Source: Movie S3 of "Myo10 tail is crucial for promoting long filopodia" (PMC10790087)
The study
The authors express several versions of human Myo10, an actin-based motor protein, in COS-7 cells, which have negligible endogenous Myo10, and compare the filopodia. The versions are full-length Myo10, a tail-truncated form with forced dimerization (HMM), and a full-length form with four point mutations (I890A, L893Q, I897A, K904A) designed to disrupt its antiparallel coiled-coil dimer (CC mutant).

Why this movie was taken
It is one of three live-imaging movies, one per Myo10 version; by its number and caption this is the CC mutant, but no label in the frames names the construct. A living COS-7 cell expresses LifeAct-GFP (green, actin filaments) and mApple-Myo10 (red). Single confocal panel, 63x objective, 37 °C. Acquired every 2 s for 10 min (300 frames); this file has 151 frames, so about 4 s apart. The printed clock (min:s) runs from 00:00 to 09:58. Scale bar 10 µm.

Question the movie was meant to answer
Where is the Myo10 signal, and how do filopodia appear, change length, persist or disappear over 10 min in a cell expressing this version of Myo10?

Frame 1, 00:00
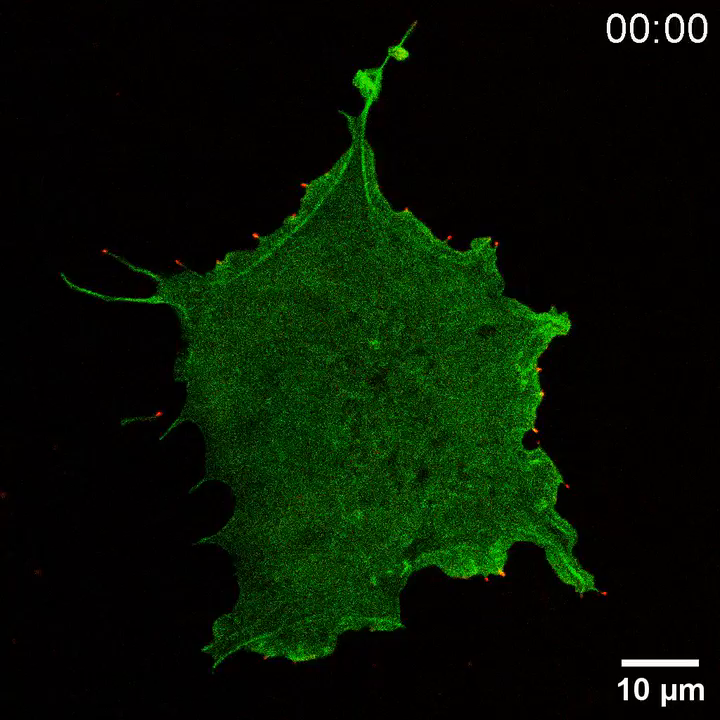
Myo10 is a motor that walks along actin toward the barbed ends. In a filopodium these ends point at the tip, so an active motor carried on parallel actin bundles collects there. In other work, full-length Myo10 is held folded and inactive until membrane phosphoinositides and dimerization through its antiparallel coiled coil open it, and the dimer helps gather filaments into new filopodia. COS-7 cells have almost no Myo10 of their own, so the expressed version, presumably the coiled-coil mutant here, should account for most Myo10 activity. The movie tests whether that motor still reaches tips and sustains filopodia.

At the start, the motor does concentrate at the periphery: about twenty small Myo10 puncta dot the margin, with no comparable accumulation in the cell body. Most cap stubs of about 1 µm or less or sit directly on the edge, while one protrusion several micrometres long at the upper left carries a tip punctum. Its longer neighbour has no obvious Myo10, nor do most of the tapered LifeAct-labelled spikes between the concave arcs of the left margin, which are probably retraction fibres. Actin-rich, ruffled lamellipodia occupy much of the right and lower edges. One frame cannot show whether the stubs are growing, stalled or shrinking.

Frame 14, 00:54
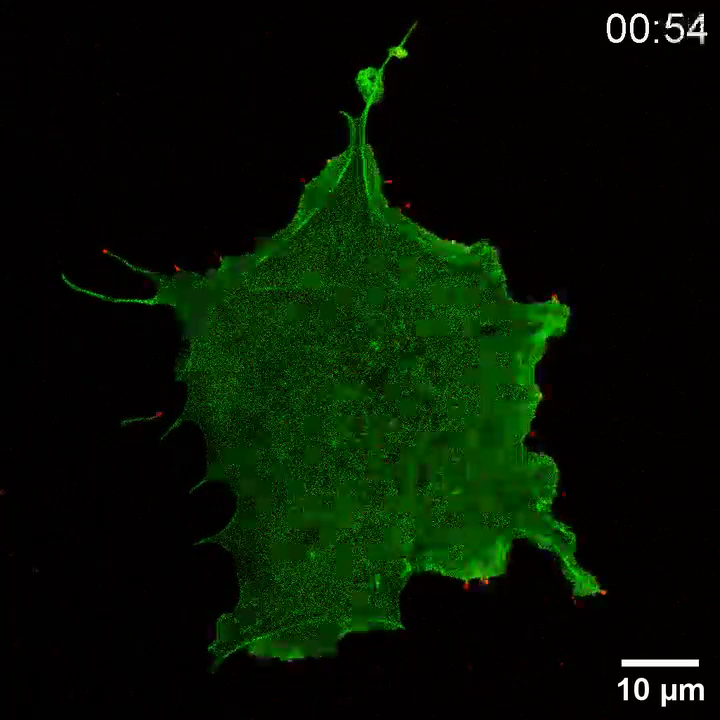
The motor sites along the active lamellipodia turn over within tens of seconds, while the long protrusions on the left hold still. On the upper right lobe, a Myo10 punctum emerges by 00:10 and rides out about 1.5 µm in 16 s (roughly 100 nm/s), so a Myo10-capped filopodium can elongate briskly here. Growth then stops: after about 00:26 the tip slips back only about 0.4 µm while the actin-rich margin moves out to meet it, so the advancing lamellipodium shortens this filopodium more than retraction does. On the lower lobe a new capped stub appears beside an existing one by 00:10, while the cap at the lobe's corner sinks into the actin margin and fades by about 00:38. Another stub stands about 1 µm off the upper neck by 00:22, while several puncta along the flanking edges fade or disappear; compression makes the faintest losses uncertain.

Myo10 therefore still reaches new protrusion ends here, but elongation lasts only seconds, perhaps because the bundles stay too weak to outrun the advancing edge. The longer tip-labelled protrusion and the unlabelled spikes barely change, which fits anchored structures and retraction fibres.

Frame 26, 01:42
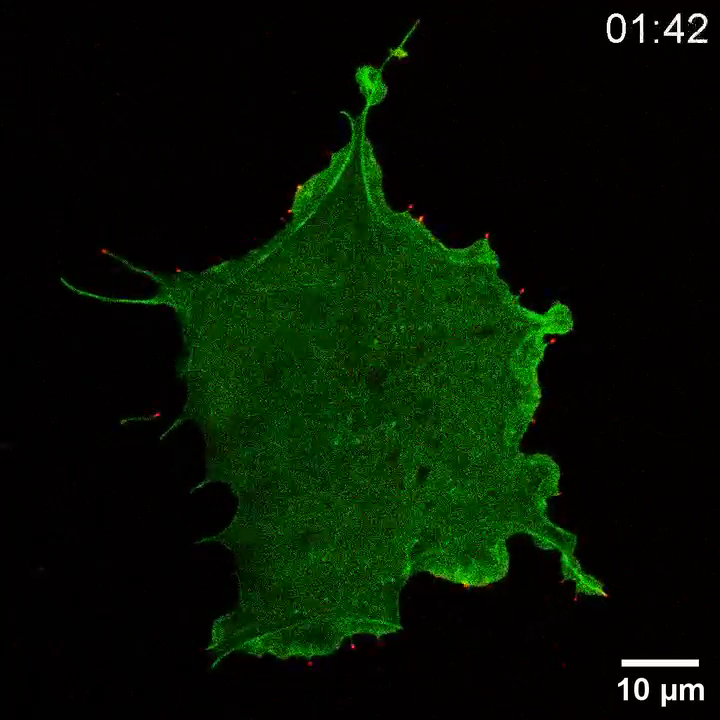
The lower lobe shows retraction and burial ending Myo10-capped stubs together, while new ones form elsewhere. Its two caps stand off the edge until about 01:06, then slip inward roughly 0.5 µm by 01:18 with the margin nearly still, so the first step is withdrawal. One cap re-emerges on a short stub at 01:26. The margin then advances about 0.7 µm over both sites: the other cap holds position and disappears by about 01:34, and the re-emerged one is embedded in actin by 01:42. On the left flank of the neck a bright cap stays almost in place as the lamellipodium swells around it, closer to simple burial.

The right-hand lobe narrows at its base into an actin-rich knob as its own puncta fade, and capped stubs appear on either side by 01:34. Others appear at the corner above it from about 01:10, where the punctum persists, and along the bottom edge. Initiation and tip localization therefore continue, but no new filopodium exceeds roughly 1-2 µm. Probably their thin bundles elongate too slowly or briefly. The long left protrusions remain unchanged.

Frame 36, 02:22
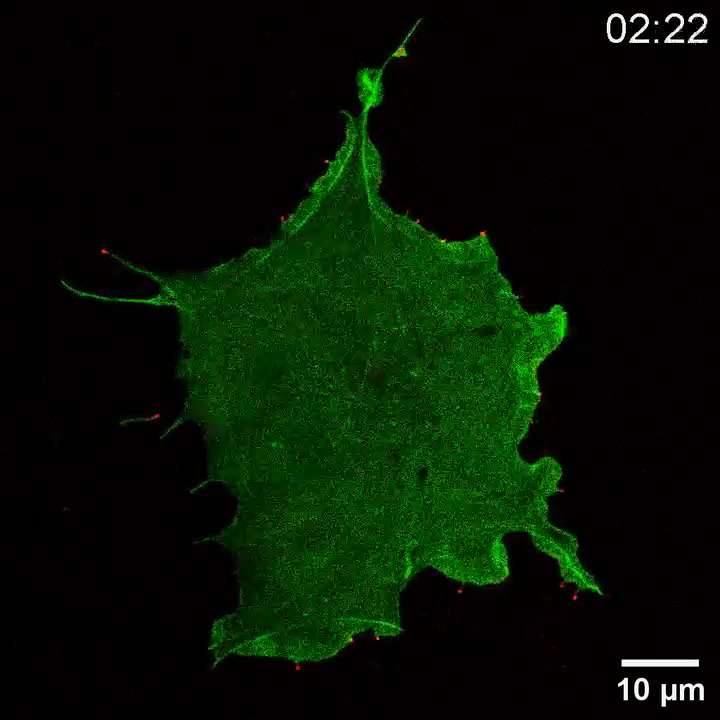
Myo10-capped stubs start again from sites that had just been buried. On the left flank of the neck, the punctum embedded in the swollen margin dims after 01:42, and by 01:54 a new cap stands about 0.8 µm out on a thin stalk beside it, while some Myo10 remains in the edge. The two spots coexist briefly, so this is fresh protrusion or rapid transfer of motor to a new tip, not mere exposure. From 02:02 the cap drifts inward about 0.9 µm and dims as the lamellipodium also draws back, and it is almost gone by 02:22. On the right, the lamellipodium fills the notch under the actin-rich knob; the Myo10 cap there merges with the edge and is gone by 02:02, while the one above dims.

Initiation continues: a punctum appears in the concave edge left of the upper right corner by 02:02, then lies at the filling margin by 02:22. A capped stub again projects from the lower lobe, still only about 1 µm. Probably tip-localized Myo10 is not enough here to keep bundles growing. The left protrusions hold still, including a seemingly detached fibre whose Myo10 sits at its cell-facing end, so that accumulation need not mark a growing tip.

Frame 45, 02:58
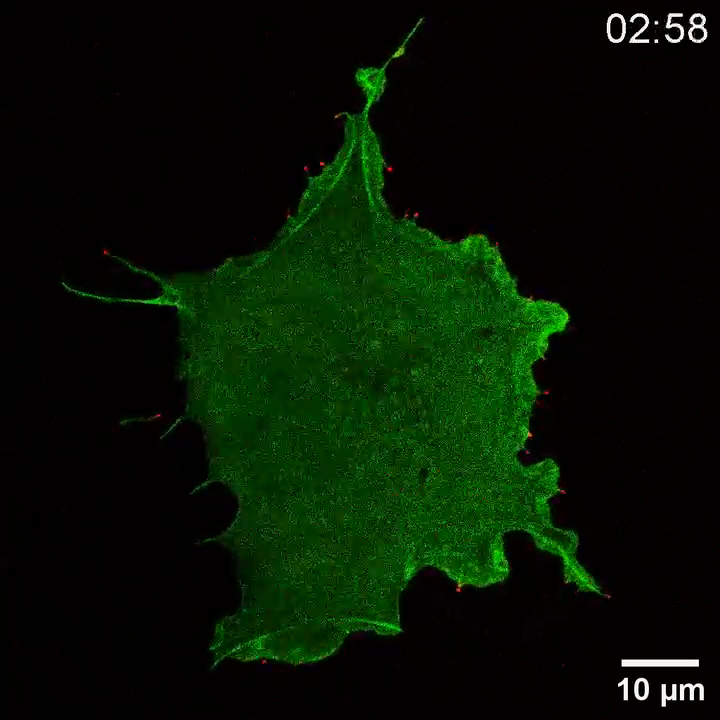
Filopodium initiation now shifts toward the flanks of the upper neck while the bottom edge loses most of its Myo10 sites. Two separate Myo10-capped stubs stand off the neck's left flank by 02:42, and a punctum on the right flank moves from the margin to roughly 1 µm beyond it between 02:42 and 02:58. The pair below the neck, present since before 01:42, keeps its caps throughout, so some stubs last more than a minute without lengthening much.

The curved, previously almost unlabelled spike at the top of the left flank carries clear Myo10 at its tip from about 02:38. The motor has probably walked along an existing bundle, so tip loading need not coincide with initiation.

At the upper right corner, the bright punctum fades as the margin becomes actin-rich and rounded; its Myo10 may have dispersed after the bundle merged into the branched network. New stubs along the right edge balance losses elsewhere, but none becomes long. The left protrusions remain static.

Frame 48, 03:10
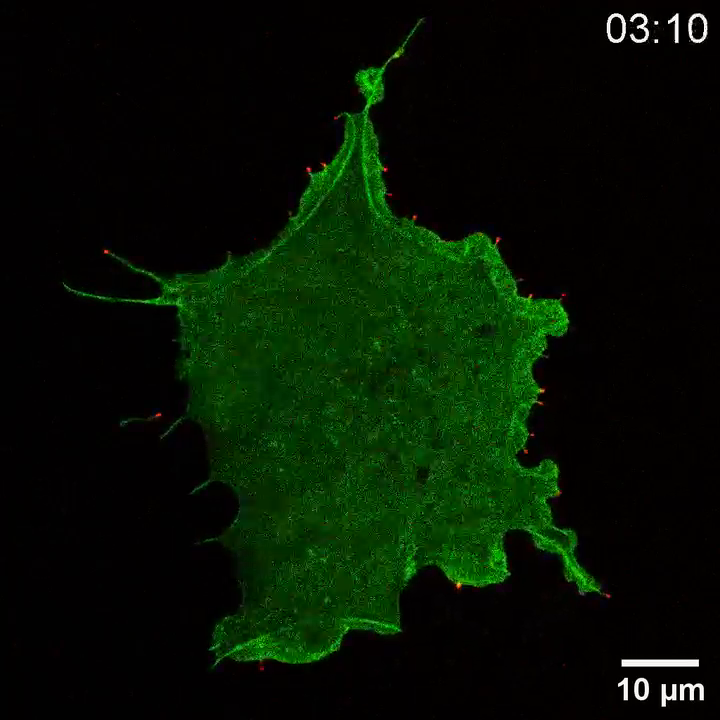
Myo10-capped filopodia now show a second way to fail: several tips move inward, rather than simply being overtaken. On the neck's right flank, the right edge and the lower right lobe, caps shift roughly 0.5 µm toward the cell in 12 s while the anchored left fibres stay put, so this is not drift. That rate, about 40 nm/s, lies within the lamellipodial actin flow measured in other cells, about 8-117 nm/s [PMC2535565]; probably tip polymerization has fallen below the rearward flow. The lower lobe's cap comes to overlap the actin margin.

Of the pair below the neck, only one clear cap remains by 03:02; the other was lost or merged with it.

Initiation keeps pace. At the rounded upper right corner a bright Myo10 cap appears by 03:02 and stands on a short stub by 03:10, so that margin stays competent after its earlier punctum dispersed. New caps also appear lower on the neck's right flank and above the actin-rich knob by 03:10. A short LifeAct spike rises on the left shoulder with no clear Myo10 yet, so actin protrudes there before the motor can be seen, and a faint new spike appears on the left margin.

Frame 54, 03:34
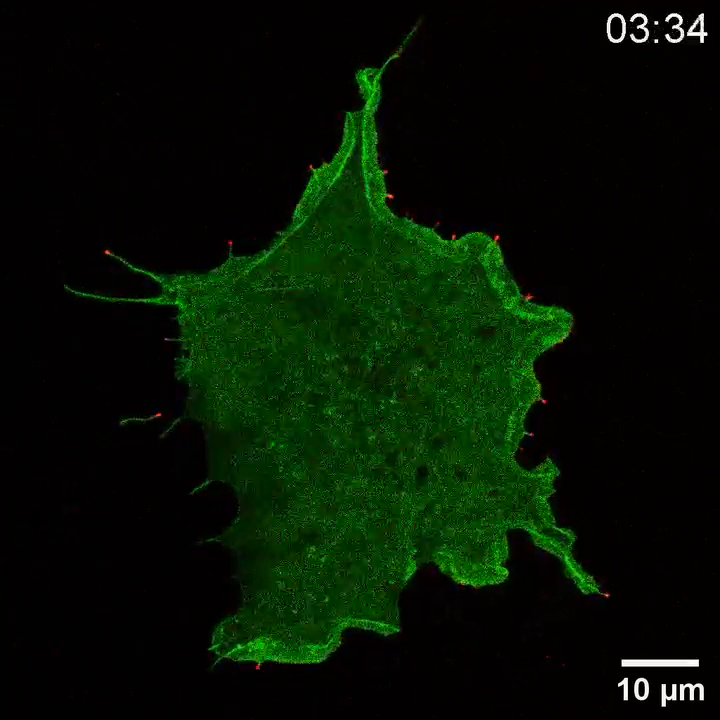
Two filopodia now load Myo10 and elongate. The short LifeAct spike seen on the left shoulder at 03:10 gains a Myo10 cap by 03:14, and the cap moves outward about 0.8 µm over the following 20 s (roughly 40 nm/s) to stand nearly 2 µm from the base. On the left margin, where little had happened, a faint new spike extends about 0.9 µm past a still edge while its tip Myo10 brightens. Probably these quiet margins advance too little to bury new bundles, though the order of events does not prove that the motor drives growth.

The curved spike at the top of the neck's left flank fails in another way: it folds against the cell by 03:18 still carrying its cap, and its Myo10 then fades in the actin margin.

On the active right side, burial still dominates. The actin-rich knob spreads into a broader lobe and its upper cap reaches the edge by 03:22, then disappears. Below it, two caps collapse into the margin by 03:22, but one clear cap protrudes near the same site by 03:30, either re-exposed or newly assembled. The lower lobe's cap fades away, while another appears beside the upper right corner. The two longest left protrusions stay in place.

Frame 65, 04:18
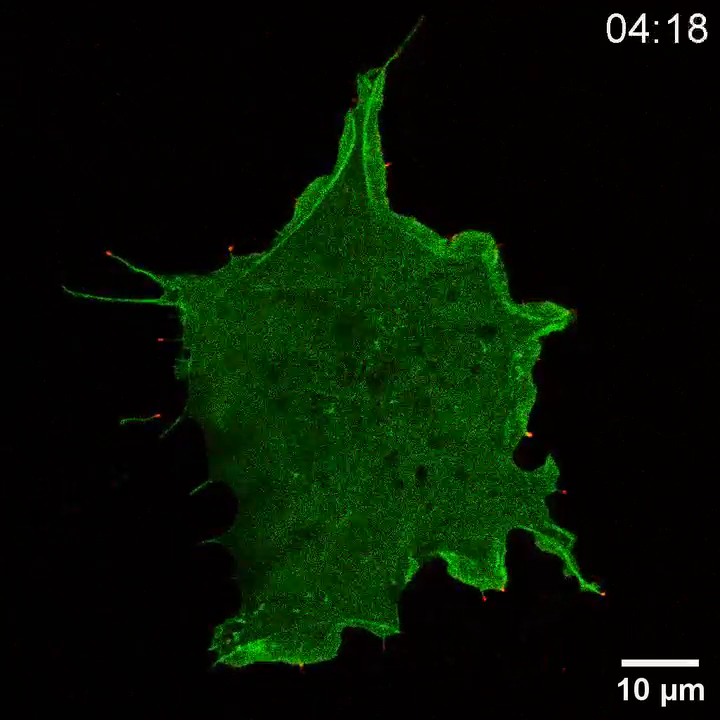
Where filopodia are not overrun they can lengthen, and crowded ones can join. On the left margin the new filopodium extends another 1.2 µm to about 3 µm by 04:02, its Myo10 cap brightening as it goes; overall growth since 03:10 is near 40 nm/s, similar to the 53 nm/s measured for Myo10-induced filopodia elsewhere [PMC5651867]. It then holds.

Lower on the right edge, the upper of two caps sweeps down along the margin about 3 µm between 03:54 and 04:02 and joins the lower one, which brightens. A streak of Myo10 along the edge links the two positions, so the upper filopodium probably folded sideways and fused, although fast loss and reappearance would look similar.

The blunt right-hand lobe gains a Myo10 cap by 03:42 and narrows to an actin-rich point by 03:50; the cap dims over the following half-minute. Probably converging bundles concentrate the motor briefly. The cap above it sinks into the edge.

New caps form on the lower lobe, the bottom edge and near the lower right notch. The left-shoulder filopodium shortens by nearly 1 µm with its Myo10 still in place, so tip loading does not secure growth. At the lower-left corner actin-rich ruffles build up with hardly any Myo10 caps, so lamellipodial actin there grows without motor enrichment.

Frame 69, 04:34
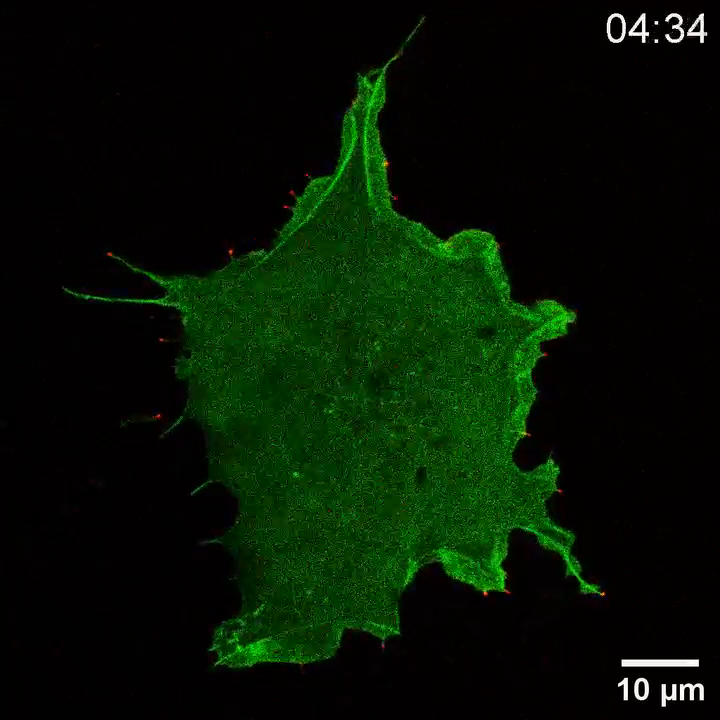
Filopodium initiation now bursts on the neck's left flank. One faint Myo10 punctum sits at that margin at 04:18, two are resolved by 04:26, and by 04:34 three capped stubs stand about 1 µm off the edge, 2-3 µm apart. The caps move outward while the margin behind them changes little, so this is mostly real protrusion rather than exposure by retraction. Probably a local rise in actin polymerization or membrane signalling primes this stretch of edge; whether the first punctum divided or the others formed separately is unclear.

Elsewhere, caps move inward with Myo10 still attached: those on the lower right notch and the lower lobe shift about 0.65 µm in 16 s, again near 40 nm/s as expected of retrograde flow, while the left-shoulder cap slips only about 0.3 µm. The joined cap on the right edge also slips inward and dims, and the neck's older right-flank cap sinks into actin, while new caps appear below each neighbouring lobe or cap. The left-margin filopodium keeps its length. The mutant's deficit, if present, therefore seems to lie in sustaining extension rather than starting it.

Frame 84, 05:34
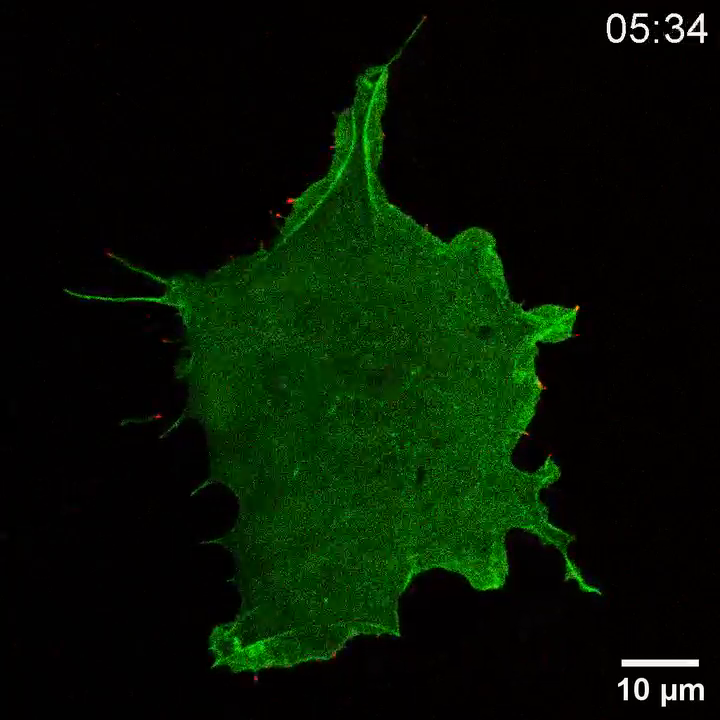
The burst on the neck's left flank proves short-lived, but the site reloads at once. The upper stub holds for about half a minute, then sinks into the margin by 05:22; the middle and lowest caps reach the edge by about 05:00. A new cap rises beside the lowest at 05:02, slips back, and by 05:30 meets another short stub; their Myo10 merges into one bright cap. Below it a filopodium reaches about 2 µm: between 05:10 and 05:18 Myo10 runs out along its thin shaft at roughly 230 nm/s, matching single Myo10 molecules walking in filopodia (about 250 nm/s) [PMC5651867]. So this motor probably still walks well on a bundle.

On the left shoulder, a LifeAct spike rises from 04:46 and gains a Myo10 tip by 05:02, again actin before visible motor, but loses it by 05:14. The older shoulder cap nearly vanishes.

The neck's right flank shows that more Myo10 does not rescue a stalled filopodium: a cap brightens by 04:42, overlaps the actin margin before 05:06, then fades. From the right-hand lobe's upper corner a capped stalk stands over 1 µm out at 05:14, then shortens to the corner. The lower lobe loses its caps, and the long lower-right protrusion loses its tip Myo10 without collapsing. At the top of the neck the thin process, whose bead-like swellings are gone, gains clear tip Myo10 by 05:22.

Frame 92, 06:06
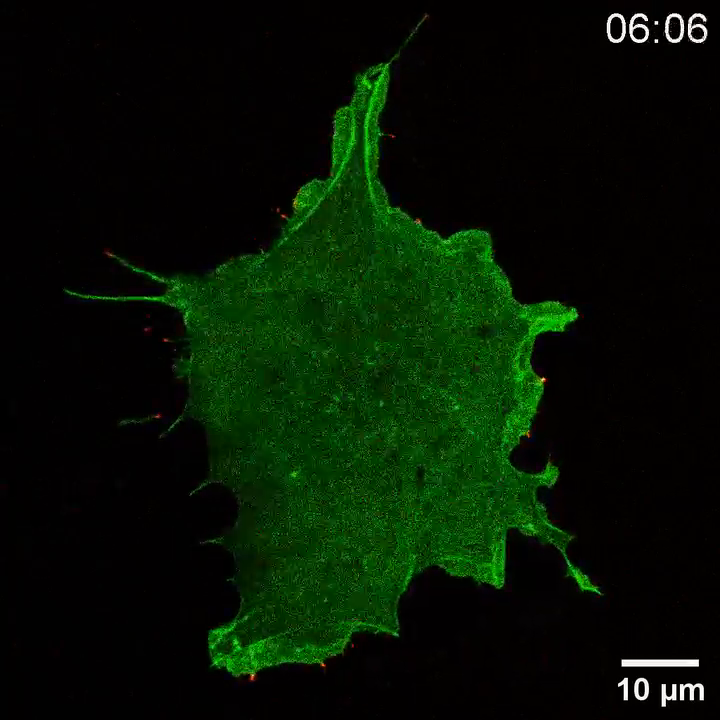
Lamellipodial expansion again absorbs Myo10-capped stubs, now on the neck's left flank. The bright merged cap there already overlaps actin by 05:38 and moves inward roughly 0.6 µm overall, and the margin then balloons into a rounded lobe as the Myo10 dims. Retrograde flow and burial probably combine here. Higher up, several brief caps disappear as that margin becomes smooth, whereas two caps below the lobe still stand clear while slipping inward at a similar flow-like pace, one of them from about 2 µm out.

On the neck's right flank, one filopodium breaks the pattern: its cap moves from the edge to over 1 µm beyond it, mostly after 05:54, on a visible thin stalk. This site can therefore support extension again after earlier failures.

The right-hand lobe loses its corner caps by 05:46 and narrows, while two bright caps below it persist at the edge without lengthening. A second Myo10 punctum becomes visible some 5 µm off the left margin with no detectable LifeAct stalk, near a fainter one that appeared about a minute earlier; perhaps they cap very thin filopodia or are remnants left behind.

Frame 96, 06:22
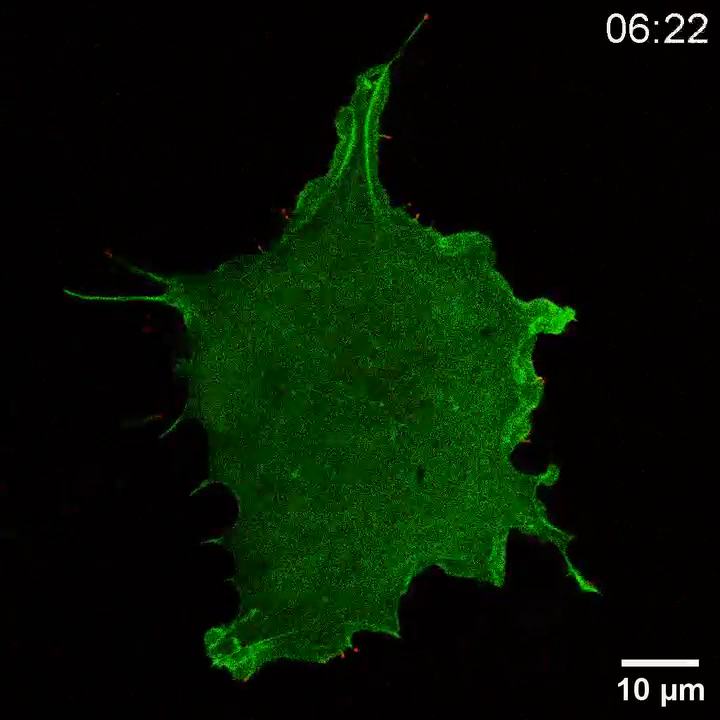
Myo10-capped filopodia now start mainly on the shoulders flanking the neck. On the right shoulder, a cap lying at the margin moves out nearly 1 µm by 06:10, a second appears beside it, and a fainter third stub is visible by 06:22. The second cap then sweeps sideways by up to about 1 µm toward the first without lengthening much. Such tilting could bring bundles together to fuse, but the two tips remain separate here.

On the left shoulder, the short LifeAct spike that had carried and then lost a Myo10 cap regains Myo10 at its end by 06:22. The actin outlasted the motor here and was loaded a second time, so the two can uncouple in either order.

The recovery on the neck's right flank is brief: that cap slips inward about 0.5 µm in 16 s, again near 35-40 nm/s, still carrying Myo10. Retrograde flow probably outpaces tip assembly once more. The lower lobe's cap also sinks into the edge and dims, while caps turn over along the bottom margin. Initiation persists, but extension does not.

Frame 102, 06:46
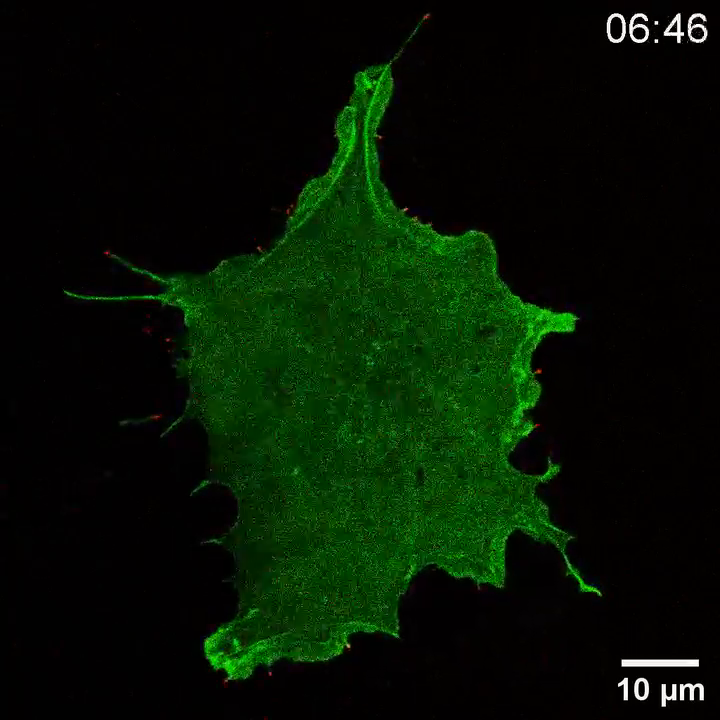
Myo10-capped filopodia keep failing where flow and burial overtake them, but on the right edge one escapes briefly. Between 06:22 and 06:30 its cap springs about 1 µm out from the rounded lobe and along the edge, faster than 100 nm/s, then slides back nearly as far by 06:42. That retreat, near 90 nm/s, is faster than the usual flow-like slip, so tilting or collapse of the shaft probably contributes; retracting Myo10 puncta in U2OS cells have a median of 110 nm/s [PMC11527427]. The margin behind it also draws back, so the cap still stands clear. The cap below travels roughly 2 µm outward and along the margin, mainly after 06:30, as the actin-rich edge forms a new corner; probably the advancing lamellipodium carries it.

The neck's right-flank cap slips inward a further 1 µm in 24 s, about 43 nm/s, until it nearly touches the margin, still carrying Myo10. This sustained, flow-like rate strengthens the retrograde-flow explanation. The three right-shoulder stubs persist but sit closer to the edge by 06:46.

The blunt right-hand lobe collapses into a narrow LifeAct-rich finger without a clear Myo10 cap, so this broad actin protrusion reshapes without visible motor enrichment. New caps dot the bottom edge, so initiation continues.

